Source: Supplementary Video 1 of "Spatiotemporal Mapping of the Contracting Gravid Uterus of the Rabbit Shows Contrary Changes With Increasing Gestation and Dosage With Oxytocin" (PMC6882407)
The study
The authors use video spatiotemporal mapping to measure local contraction of the uterine wall in anaesthetised pregnant rabbits at mid (18–21 days) and late (28 days) gestation, untreated and after intravenous oxytocin and then salbutamol.

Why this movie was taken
It shows the uterus at day 28 of gestation without added drug. The left uterine horn, still attached to the animal, lies in a warmed, oxygenated saline bath and is filmed from above. The grey image is its surface, dusted with carbon black; the dark specks are tracked to calculate area strain rate. The colour map is confined to an ellipse placed over a fetus, along the long axis of the horn, to avoid artefacts at the edges. Per the methods, yellow is rapidly shrinking (contracting) area, red more slowly contracting, blue expanding; a related figure legend words the red/yellow order differently. Black is not defined. Single panel; no clock or scale bar visible in the frames supplied, and playback speed is not stated.

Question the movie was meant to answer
Where and when does the surface of the uterine wall contract or expand, and how, if at all, is this activity organised in space and time?

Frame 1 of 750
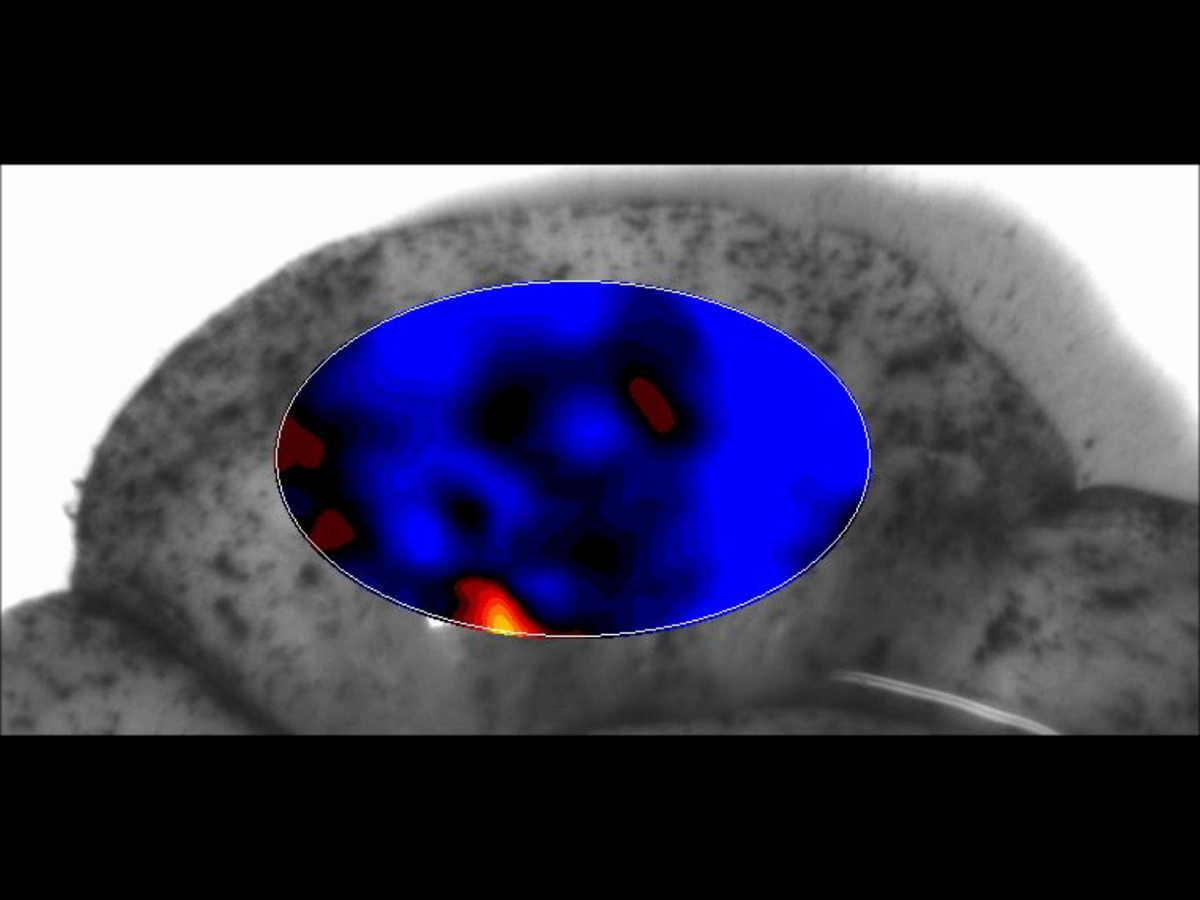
The uterine horn is a muscular tube, here bulging around a day-28 fetus, with a constriction on either side before the neighbouring swellings. Its wall, the myometrium, has outer longitudinal and inner circular smooth muscle. It is known from other work that these cells fire spontaneous action potentials, admit calcium through voltage-gated channels and shorten by myosin activation. Gap junctions pass excitation between cells, and in many mammals this coupling rises towards term. Rabbits deliver at about 31 days, so this undrugged horn probes how far muscle nearing labour already acts together: in isolated patches, or in waves that spread across the wall.

At this moment most of the mapped wall is expanding, most uniformly across one end of the ellipse, while contraction is confined to a few small patches. The fastest shortening is at one long edge, though glare just outside it could disturb speck tracking there. Two weaker patches lie at the opposite end from the broad expansion, and another stands alone in the interior. Expanding muscle may be relaxing after an earlier contraction, or being stretched by contracting neighbours or shifting contents. The wall is therefore not contracting as one unit, but a single frame cannot show whether these patches are fixed, spreading or fading.

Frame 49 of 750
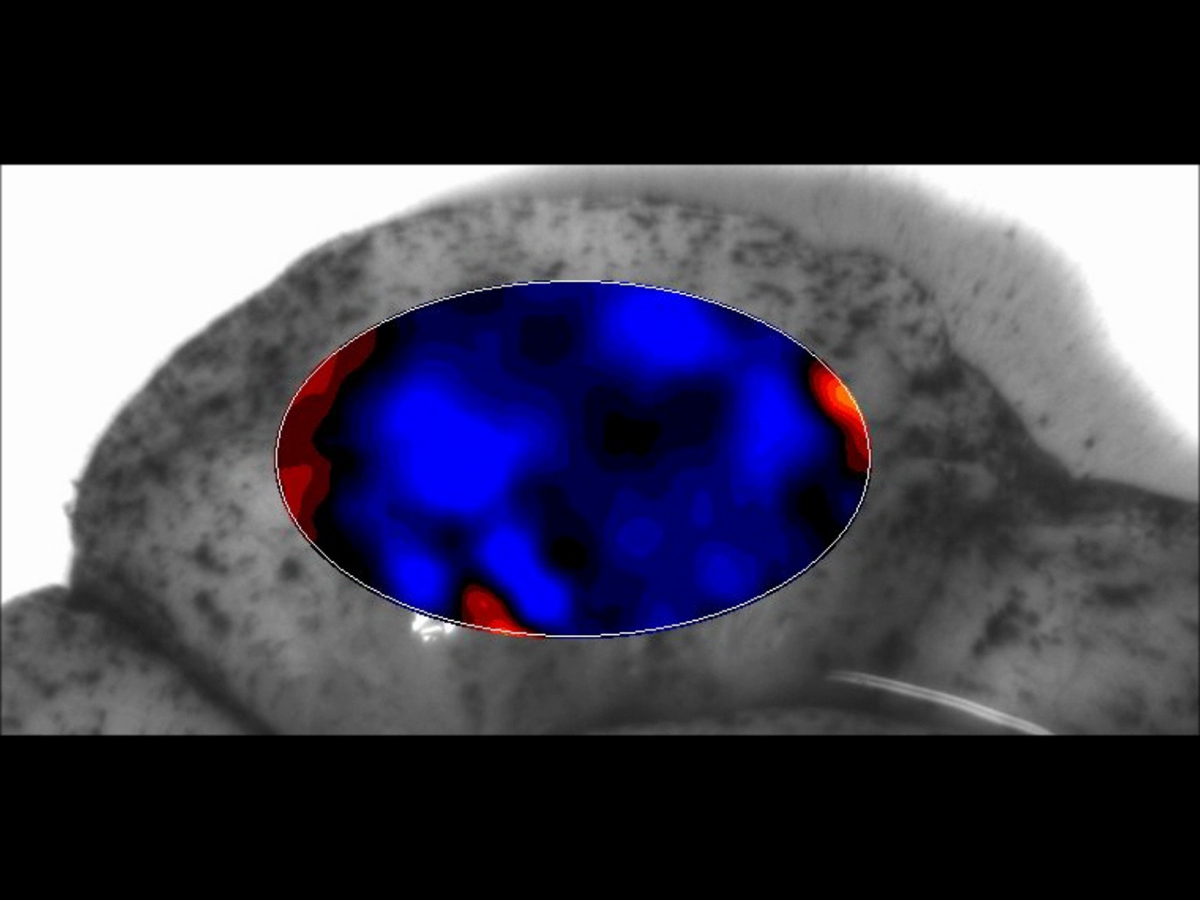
Contraction is shifting between separate regions of the wall, with no front crossing the mapped area. At the end where two weak patches began, they joined and strengthened into an uneven band, probably as excitation recruited neighbouring muscle bundles. The long-edge patch kept shortening fast, then weakened sharply late in the interval. That fade as the nearby glare grew argues against a simple glare artefact, though tracking there remains uncertain. The isolated interior patch flickered and disappeared.

The opposite end slowed from strong expansion, and a new contraction has just appeared at its margin. No contraction visibly travelled across the middle to reach it, so it probably began locally or entered from wall outside the ellipse. Meanwhile, strong expansion became concentrated beside the contracting band, as expected if shortening muscle stretches its more compliant neighbours, though local relaxation would look the same. So far, the horn behaves as several locally active regions, without obvious coordination between them.

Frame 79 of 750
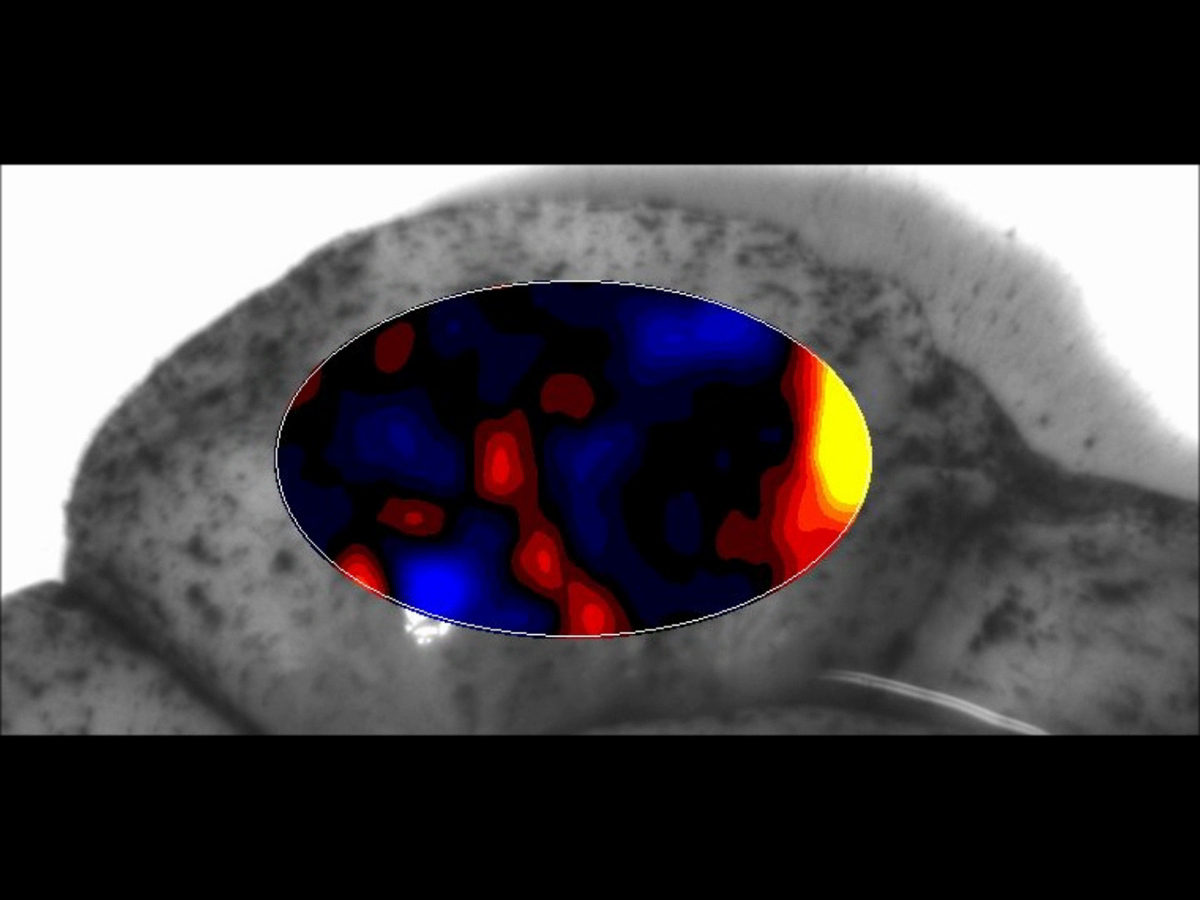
The muscle at the end where contraction had just appeared is now shortening hard. Its small marginal patch spread along that end, mostly across the horn's axis, and intensified before widening slightly inward. This probably reflects excitation recruiting neighbouring bundles through gap junctions, perhaps along circular muscle, although area strain cannot separate the two layers. The source may lie outside the ellipse, toward the adjoining constriction.

In the interior, strong expansion subsided and a broken chain of weaker contractions formed from one long edge toward the middle. Its edge portion appeared, ebbed, then strengthened as the chain abruptly lengthened. Non-contracting or expanding wall still separates most of it from the strong end, so no single front is seen linking them; local firing or unseen spread remains possible. The band at the other end has largely faded. Contraction now involves more of the wall and has some local spread, but remains patchy rather than horn-wide.

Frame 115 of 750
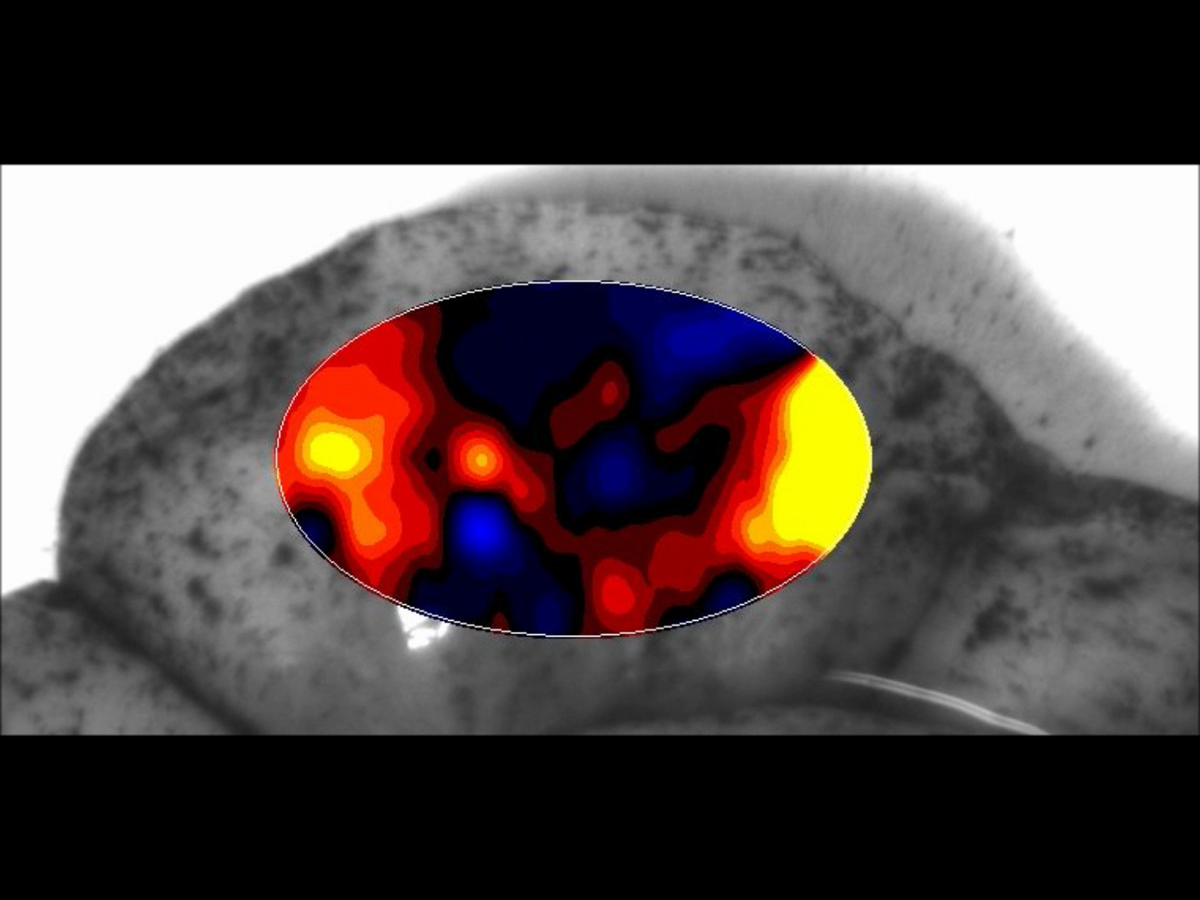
Contraction now occupies both ends of the mapped wall at once. The end already shortening hard keeps recruiting muscle, its front advancing steadily inward along the horn. At the other end, where the earlier band faded, contraction returned at the margin, strengthened and merged with nearby patches into a broad band. This second bout suggests that the muscle there had recovered excitability, or that excitation re-entered from beyond the ellipse. Wall beyond both ends shifts slightly toward this second end, so the horn is moving as a whole rather than bulging locally, perhaps because the stronger contraction at the far end is displacing fetus and fluid.

Weak shortening now links the two ends through the middle and one long edge, while much of the opposite long edge still expands. The overlap could reflect coupling or coincidence; no strong front has crossed between them. An interior patch contracted intensely, dropped abruptly and partly recovered beside equally compact expansion. Shortening muscle could stretch its neighbour this way, but the briefly square, paired shape also suggests a speck-tracking error.

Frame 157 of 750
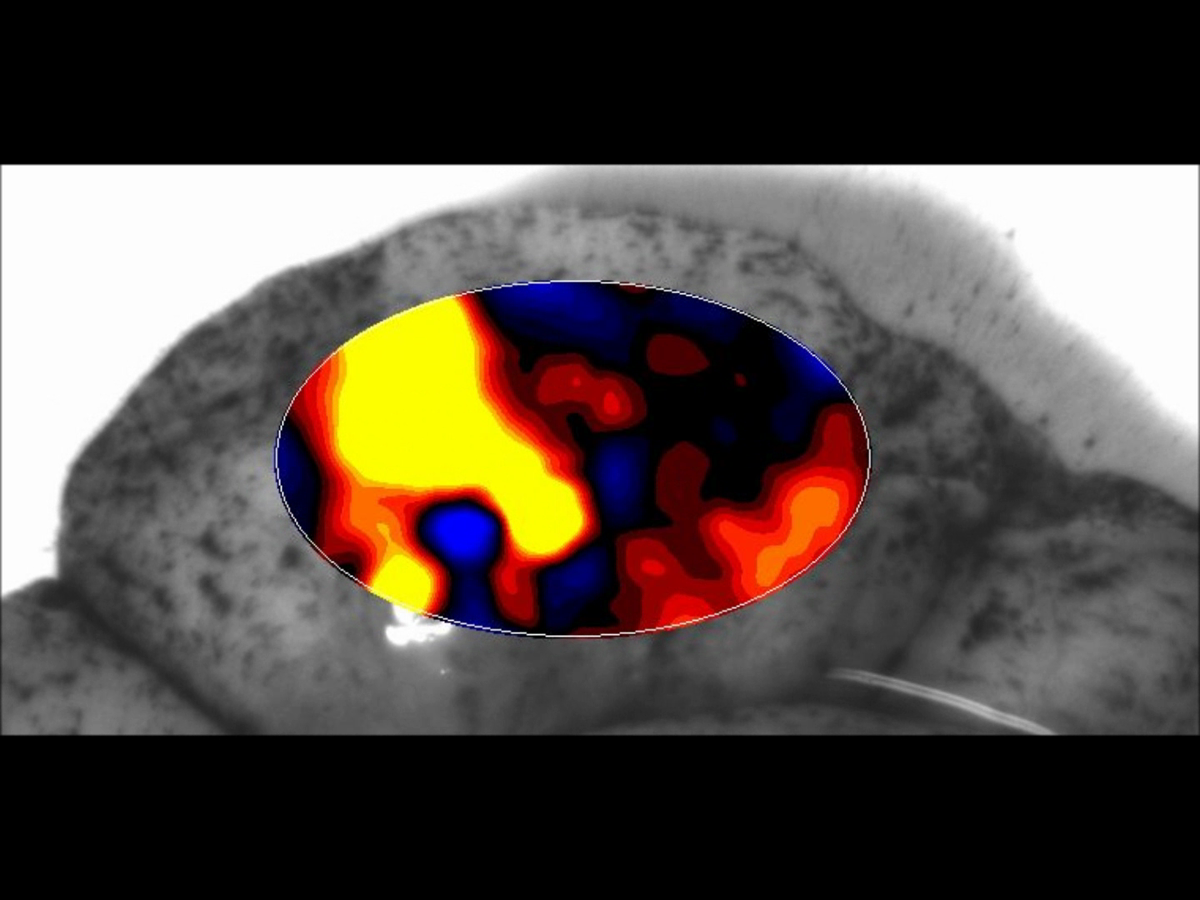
Myometrium at the two ends is diverging: one end is recruiting while the other lets go, although both still shorten. Where the second bout had begun, muscle recruits strongly: a few fast-shortening spots fuse into a broad band across the horn, reaching one long edge. The band's leading side moves inward by roughly a fifth of the mapped length while wall at the tip behind it slows and begins expanding. This looks like a short travelling wave, probably carried from bundle to bundle through gap junctions, with relaxation or stretch following behind.

The other end's inward advance stalls; its contraction persists, then shrinks, splits and weakens, probably as calcium entry falls and the muscle relaxes. The weak link between the ends broke up before the new band grew, so it gives little support for conduction from one end to the other.

The interior pair moved slightly inward, swung from lying across the horn to lying along it, and intensified, square-edged again, before its contracting half merged with the band. Real recruitment may contribute, but its persistent coupled expansion and quick reorientation still suggest distorted tracking. Contraction also returned beside the glare, where tracking remains uncertain.

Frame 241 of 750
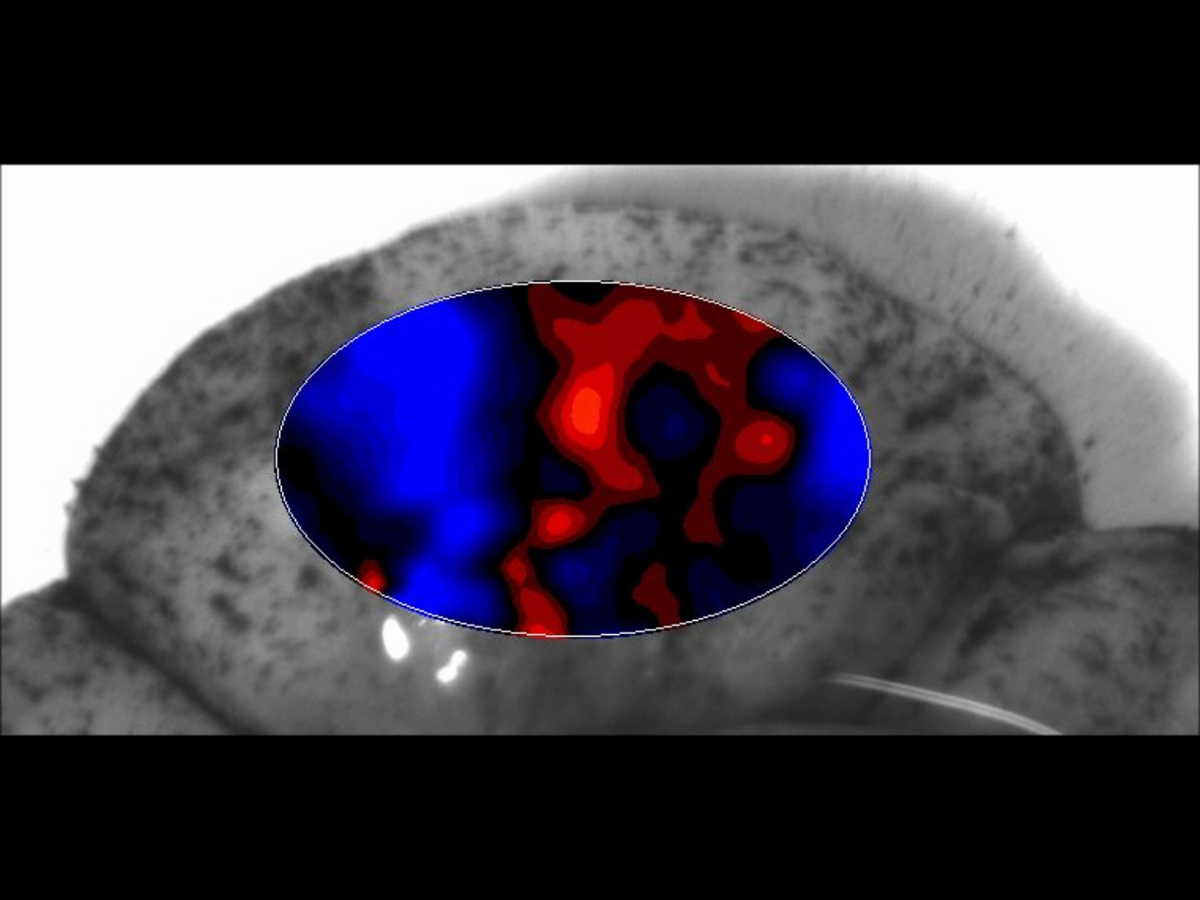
The travelling contraction dies out near the middle of the mapped wall, and relaxation sweeps in behind it. At first its strong core holds much of its width while expansion widens from the tip. The core then narrows, breaks into spots and weakens quickly, leaving a faint, broken line of shortening farther inward. Its strong front, which had advanced earlier, now nearly stalls while the trailing side keeps catching up, so most of the apparent travel in this stretch is muscle nearer the tip relaxing first. Recruitment inward probably failed in less excitable or poorly coupled bundles, though I cannot see voltage or calcium.

The opposite end lost its remaining contraction and began expanding while the band was still strong, so for a short time the two ends were in opposite phases. The wall beyond both ends then shifted toward that end, farther on its side, suggesting that fetus and fluid were pushed that way and stretched relaxing muscle. Both ends now expand together, so that opposition was brief.

Shortening beside the glare faded, and the suspect interior pair lost its square form and dissolved.

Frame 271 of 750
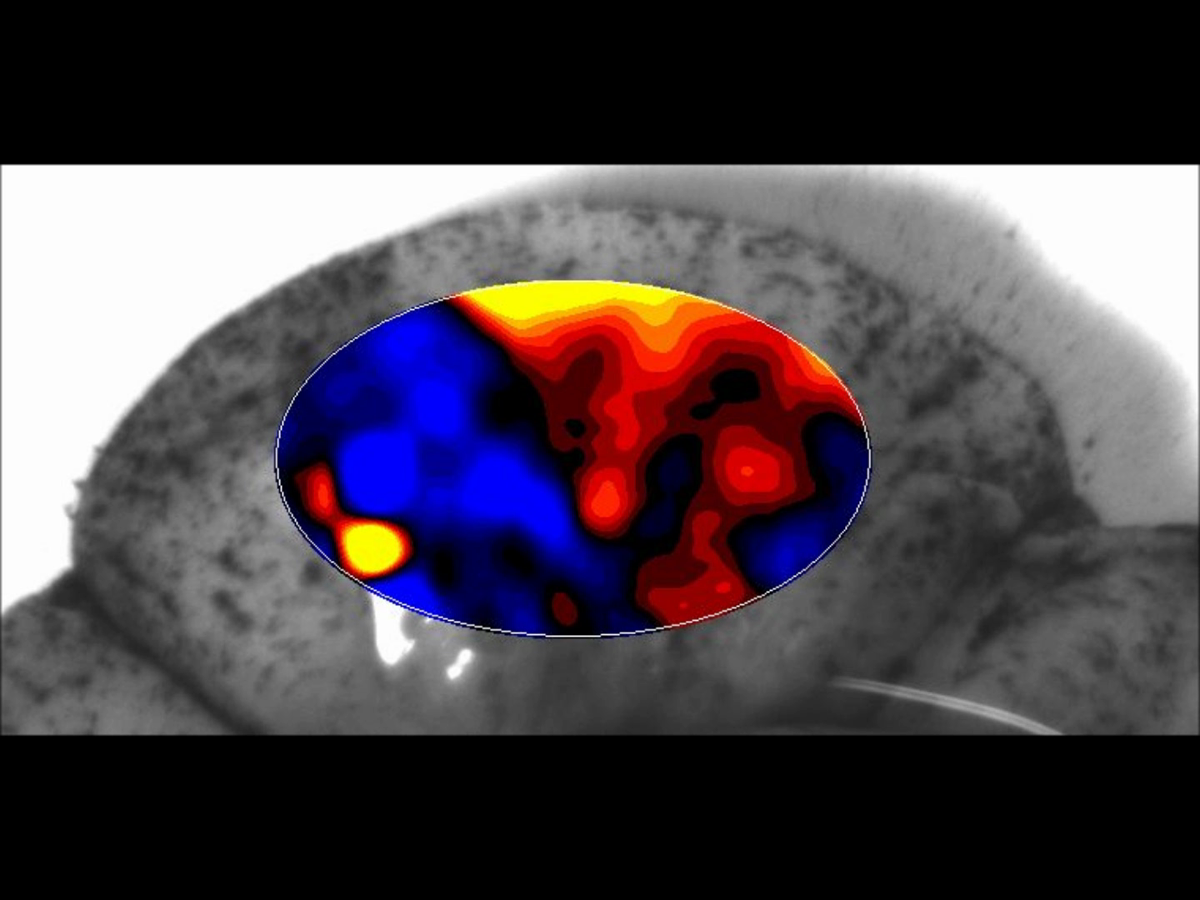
A new bout of contraction begins along the long edge opposite the glare, where muscle had been nearly quiet. As the old band's link to this edge fades, shortening there almost vanishes, then returns along most of the edge nearly at once: strongest at one spot, weaker from there toward the far end. The fast part lengthens along the horn, and shortening deepens inward to the remnants in the middle. The brief lull suggests fresh firing, or entry from wall outside the ellipse, rather than simple continuation of the dying wave. The near-simultaneous start implies fast conduction, perhaps through longitudinal bundles that this strip follows, or a shared source out of view; the wall curves away here, so rolling of the horn could also mimic shrinkage.

The far end's expansion weakens as contraction reaches its margin. The opposite end still expands behind a sharp oblique boundary, consistent with stretch by the shortening muscle or continued relaxation.

The patch beside the glare intensifies just as the glare lengthens, which weakens my earlier argument against an artefact. A compact interior burst flares and collapses too briefly to distinguish local firing from mistracking.

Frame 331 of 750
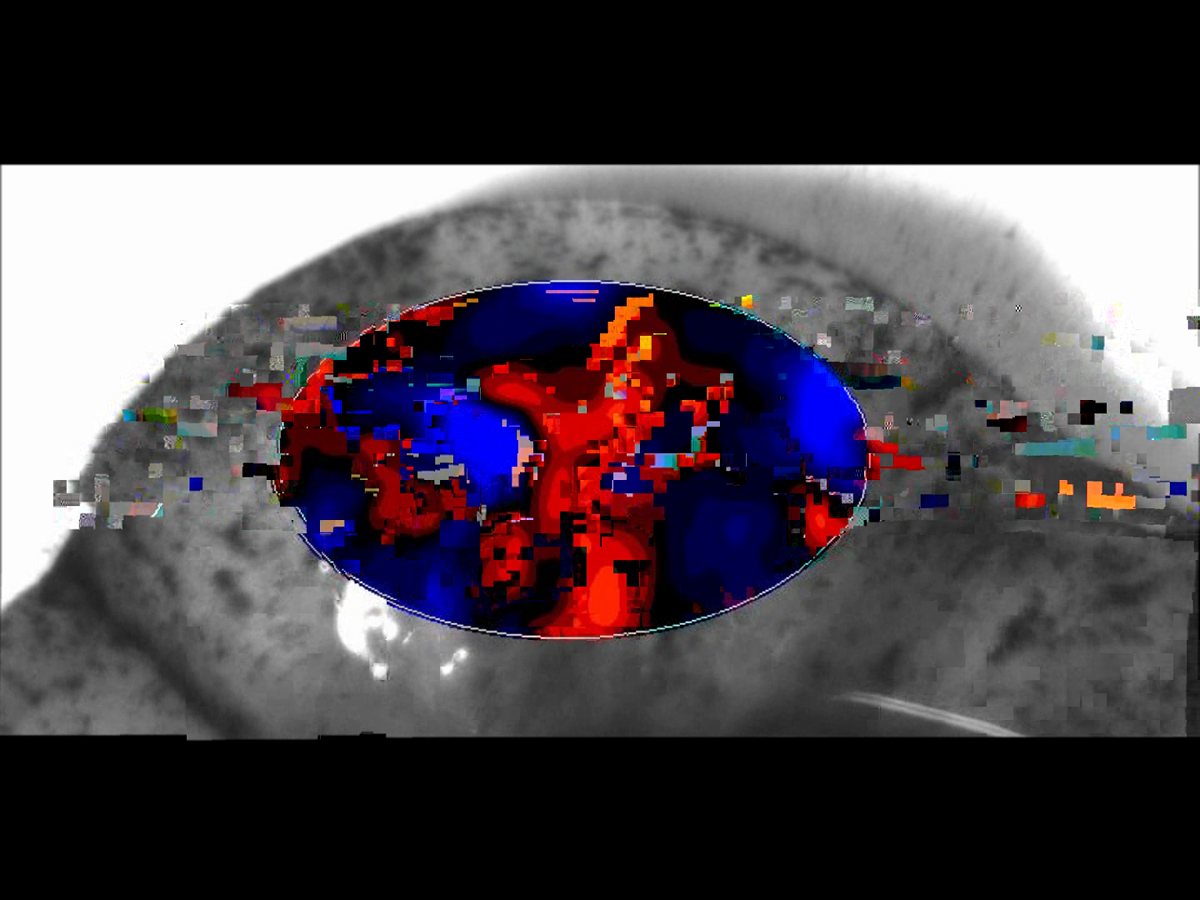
The long-edge contraction recruits muscle inward and along the horn, then gives way to expansion. Fast shortening keeps to that edge, but its peak slides toward the far end by about a quarter of the mapped length, while compact fast spots also flare in the middle and weaker shortening reaches into the wall at both ends, replacing much of their expansion. This graded spread and drift suggest conduction through better-coupled bundles than in the earlier isolated patches, although rolling of the curved wall could contribute. The edge then weakens and quickly turns to expansion, as does the far end, probably through relaxation as calcium is cleared from the cells, leaving weaker shortening mainly in a cross-horn band through the middle.

Beside this band, a compact area of wall keeps expanding strongly, ringed for a time by contracting spots. Shortening bundles may be stretching it, but such tight pairing again raises doubt about tracking. The patch beside the glare fades.

Video corruption now crosses the map and the bare wall outside it, so the broken fragments are not contractions; only the smooth areas, including the expanding long edge and far end, are reasonably readable.

